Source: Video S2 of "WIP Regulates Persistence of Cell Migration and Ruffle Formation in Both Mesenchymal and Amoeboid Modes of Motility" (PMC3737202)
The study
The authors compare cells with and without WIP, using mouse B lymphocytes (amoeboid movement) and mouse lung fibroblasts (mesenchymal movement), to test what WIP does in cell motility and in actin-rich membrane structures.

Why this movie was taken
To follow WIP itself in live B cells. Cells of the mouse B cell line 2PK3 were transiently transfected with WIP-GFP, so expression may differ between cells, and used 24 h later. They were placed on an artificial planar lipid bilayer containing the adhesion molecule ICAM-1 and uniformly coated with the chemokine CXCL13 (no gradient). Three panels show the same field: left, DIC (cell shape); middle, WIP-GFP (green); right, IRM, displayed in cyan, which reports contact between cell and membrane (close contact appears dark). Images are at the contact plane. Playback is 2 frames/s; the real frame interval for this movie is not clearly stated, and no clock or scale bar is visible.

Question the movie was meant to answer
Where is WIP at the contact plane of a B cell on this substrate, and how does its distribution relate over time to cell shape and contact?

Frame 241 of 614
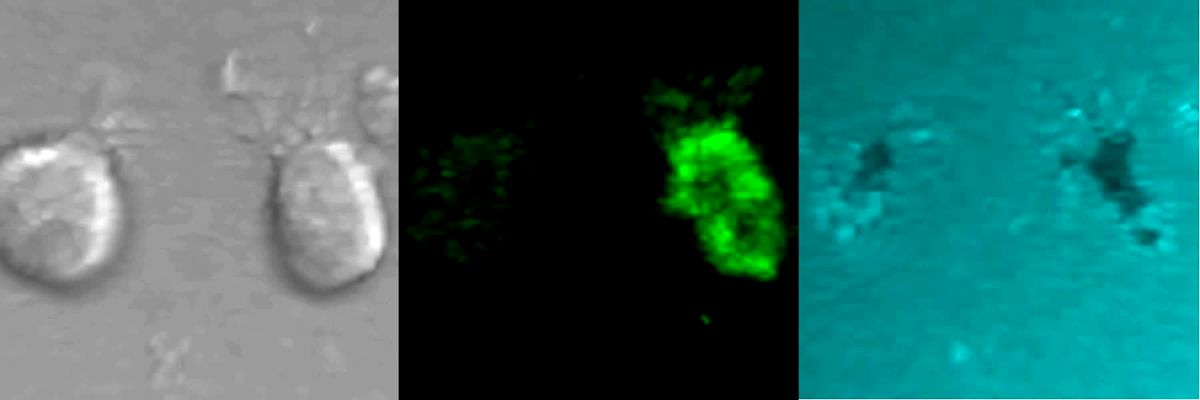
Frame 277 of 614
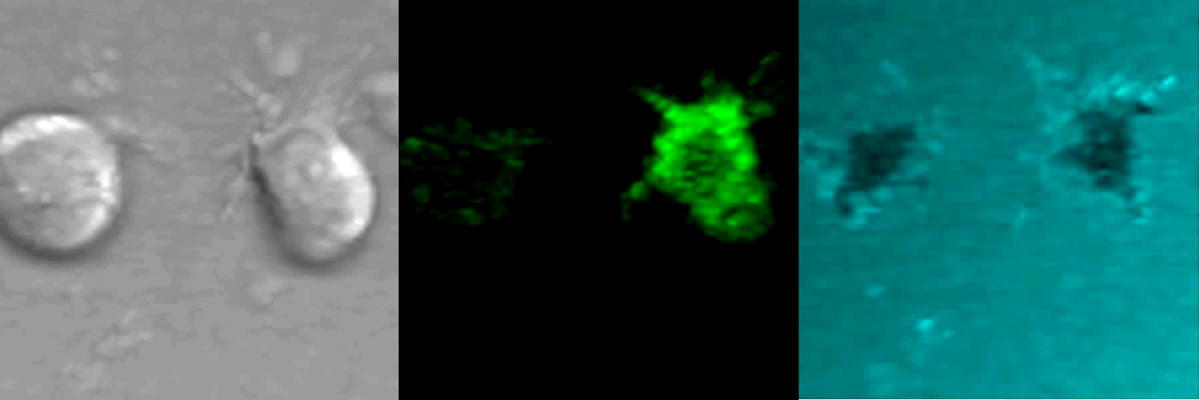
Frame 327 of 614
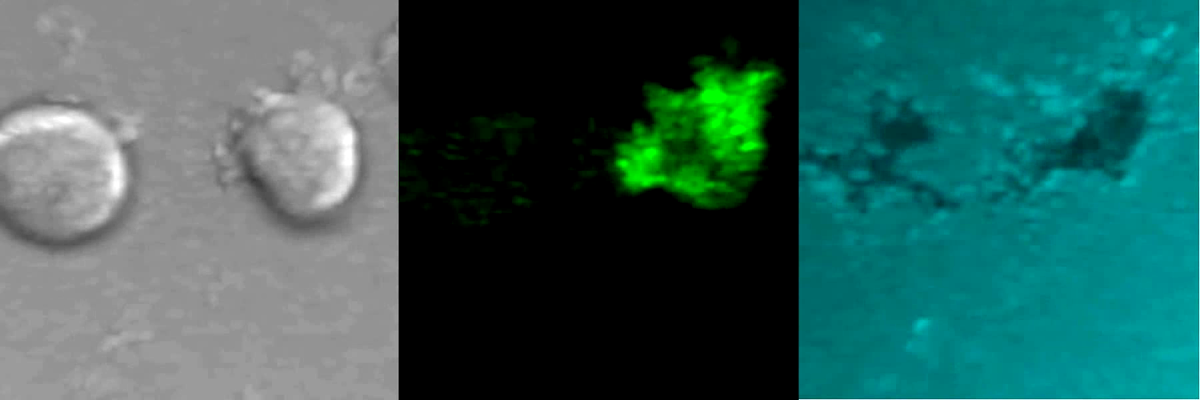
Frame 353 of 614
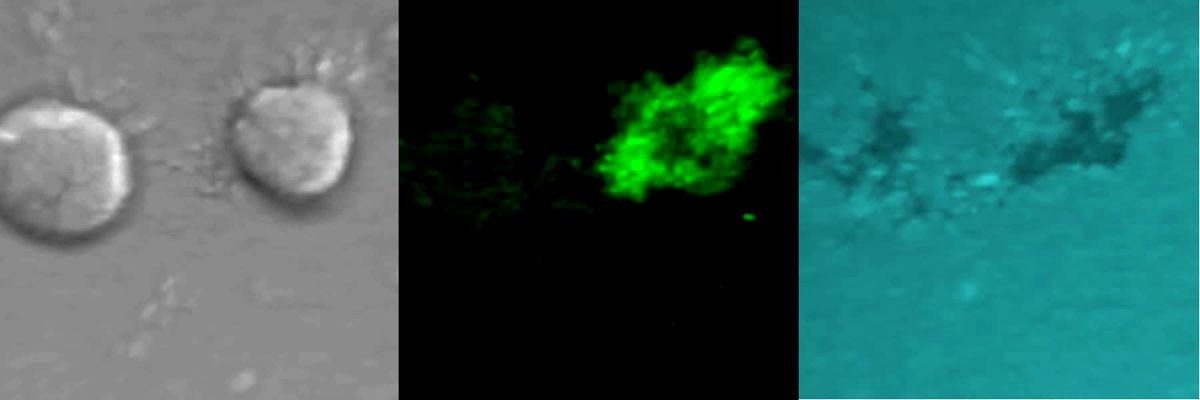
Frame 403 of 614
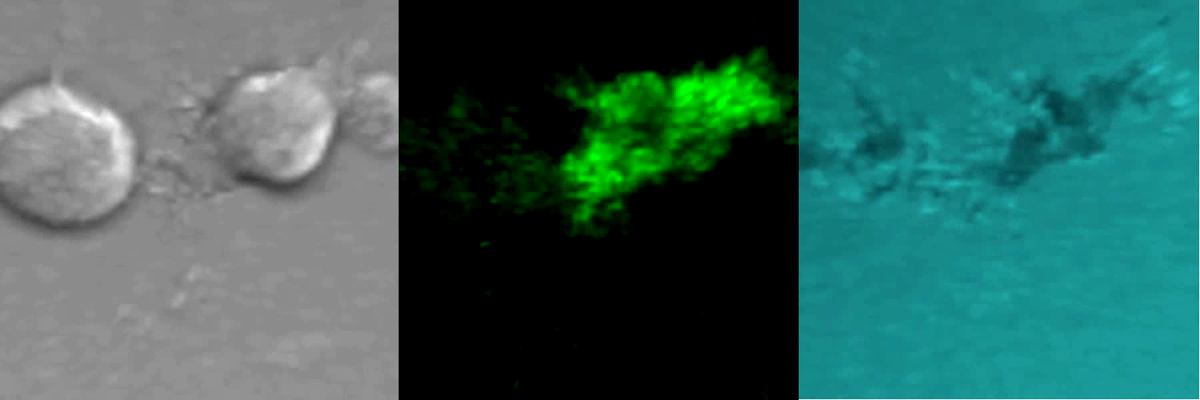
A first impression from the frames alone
WIP leaves contacts as they age, forming a temporary ring around a dim centre. Seen: WIP-GFP is bright over early or growing contact. It then forms one or two dim zones with bright rims over the dark patch (241-298), stays low over the middle of the contact (327-385), and partly refills by 403. Earlier notes measured higher WIP over newly dark contact (about 1.36 times the cell median) than over lasting contact (about 1.05), so the gap is not simply a thin footprint. Known: cytotoxic T cells clear cortical actin from the synapse centre. Inference: a B cell on ICAM-1 and chemokine, without antigen, may clear WIP-associated actin locally as adhesion matures. The nucleus, an organelle or raised membrane could instead exclude the protein.

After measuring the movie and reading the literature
Dim WIP centre reflects position, not contact age
In one crawling B cell, a fluorescent actin-regulating protein really does form a bright ring around a dim centre, but how dim a spot is depends on where it lies under the cell body and not on how long it has touched the surface, so the movie does not show the protein leaving ageing contacts.

Two limits come first. This is one bright B cell, and the movie has no free GFP, membrane, nuclear or actin marker, so the cause of any dim zone cannot be tested here.

A crawling B cell has a flat ruffling front and a rounded body largely filled by nucleus. The first reader saw WIP-GFP ring a dim centre over close (dark) contact and proposed that WIP leaves contacts as they mature.

The ring is real. The file holds 50 distinct images, about 30 s apart when matched to Fig S2. In images 20-33 (frames 241-413) the centre falls to 0.38-0.68 of the cell median with little saturation. It does not refill by frame 403: the minimum is 0.41 there and 0.26-0.61 later. A second rear dim zone lies mostly off contact.

The ageing explanation fails. WIP falls from 1.35 on new dark pixels to 0.96 on old ones, but new contact forms at the edge and old contact lies under the body. With distance from body centre included, the slope goes from -0.149 to +0.022 per doubling (CI -0.011 to 0.057). It was never significantly negative in 8 of 8 variants, although injected slopes of -0.05 were recovered. Distance to the dark-patch edge does not replace body position: it leaves the slope intact. Clearing faster than one 30 s step is not excluded.

My preferred cause, inferred, is displaced cytoplasm under the body beside a bright lamella. In this construct's blot, from transduced primary B cells, a 27-30 kDa fragment dominates, so green may partly report volume; small GFP enters nuclei, so the nucleus itself is uncertain.

Three results go against pure geometry. Under the body, dark contact is dimmer than non-dark at matched position, in 13-14 of 14 window images and 25-27 of 33 overall. The near-black second cell agrees in 3 of 4 periods, though its ring appears in only 2 of 4. And the hole's motion in the window fits body and contact equally, with single steps favouring contact; body wins only over the longer run, in x. A standing, position-set clearing therefore stays open.

The authors already show this ring in Fig S2, marking only the lamella. Actin-poor centres are known in cytotoxic T cells (PMC4448150) and antigen-engaged B cells (PMC10715734; PMC10705906). This is an unremarked feature of a published figure, probably ordinary.

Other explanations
1. WIP leaves contact as adhesion ages (first reader). For: raw decline; survives control for dark-patch edge distance. Against: vanishes with body radius in 8 of 8 analyses, though injected slopes are recovered; old outer contact bright. Age and radius are partly confounded, so fast clearing within one 30 s step is not excluded. 5%.
2. Position-set central clearing over close contact, age-independent. For: central dark contact dimmer at matched position; weak cell 3 of 4 periods; hole steps follow contact in the window; phalloidin in Fig 1e shows dim interiors and bright edges. Against: no volume control, off-contact dim zones, dim spots before contact. 22%.
3. Display, saturation, bleaching or cross-fade artefact alone. Against: ring present in the authors' own panels; low saturation, stable median. 3%.

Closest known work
Nearest: PMC3737202 (source; passages and figures opened): same cell and same ring in Fig S2, centre not discussed. Left as new: only the measured link to position and the age-independent dimness over central contact, in one cell.
PMC4448150 (opened, passages): cytotoxic T cells go from actin-rich contact to reduced cortical actin within 1 min, later recovering. Same: cleared centre; differs: target antigen, actin, timed to contact.
PMC10715734 (opened, passages): B cells on antigen form inner F-actin foci round an F-actin-poor centre. Differs: antigen, actin.
PMC10705906 (opened, passages): A20 B cells on anti-Ig have a peripheral actin ring and central actin-depleted region; ICAM-1 alone did not stimulate spreading.
PMC9142150 (opened, passages): ICAM-1 with anti-IgM gives actomyosin arcs in B cells.
PMC2707003 (opened, passages): NK cells on anti-LFA-1 alone form no edge actin ring.
PMC6077251 (opened, passages): B cells with WIP lacking actin binding; no WIP-GFP contact dynamics in passages read.

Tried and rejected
Contact age as driver: rejected by age/radius regression, injection check and four darkness definitions. Refilling by 403: rejected by tracking. Dark-patch edge distance as the hidden variable: rejected, it leaves the age slope intact. Hole travel as proof of body over contact: withdrawn; in the window they tie and steps favour contact. Worry that the tracker was forced toward the body: rejected, identical track without the constraint. Off-centre position as cause of the central contact link: rejected by 2-D matching. Saturation/bleaching as cause: rejected. Left cell as clean replicate: too dim and inconsistent. Video S1 as cytoplasmic control: unsuitable, not measured.

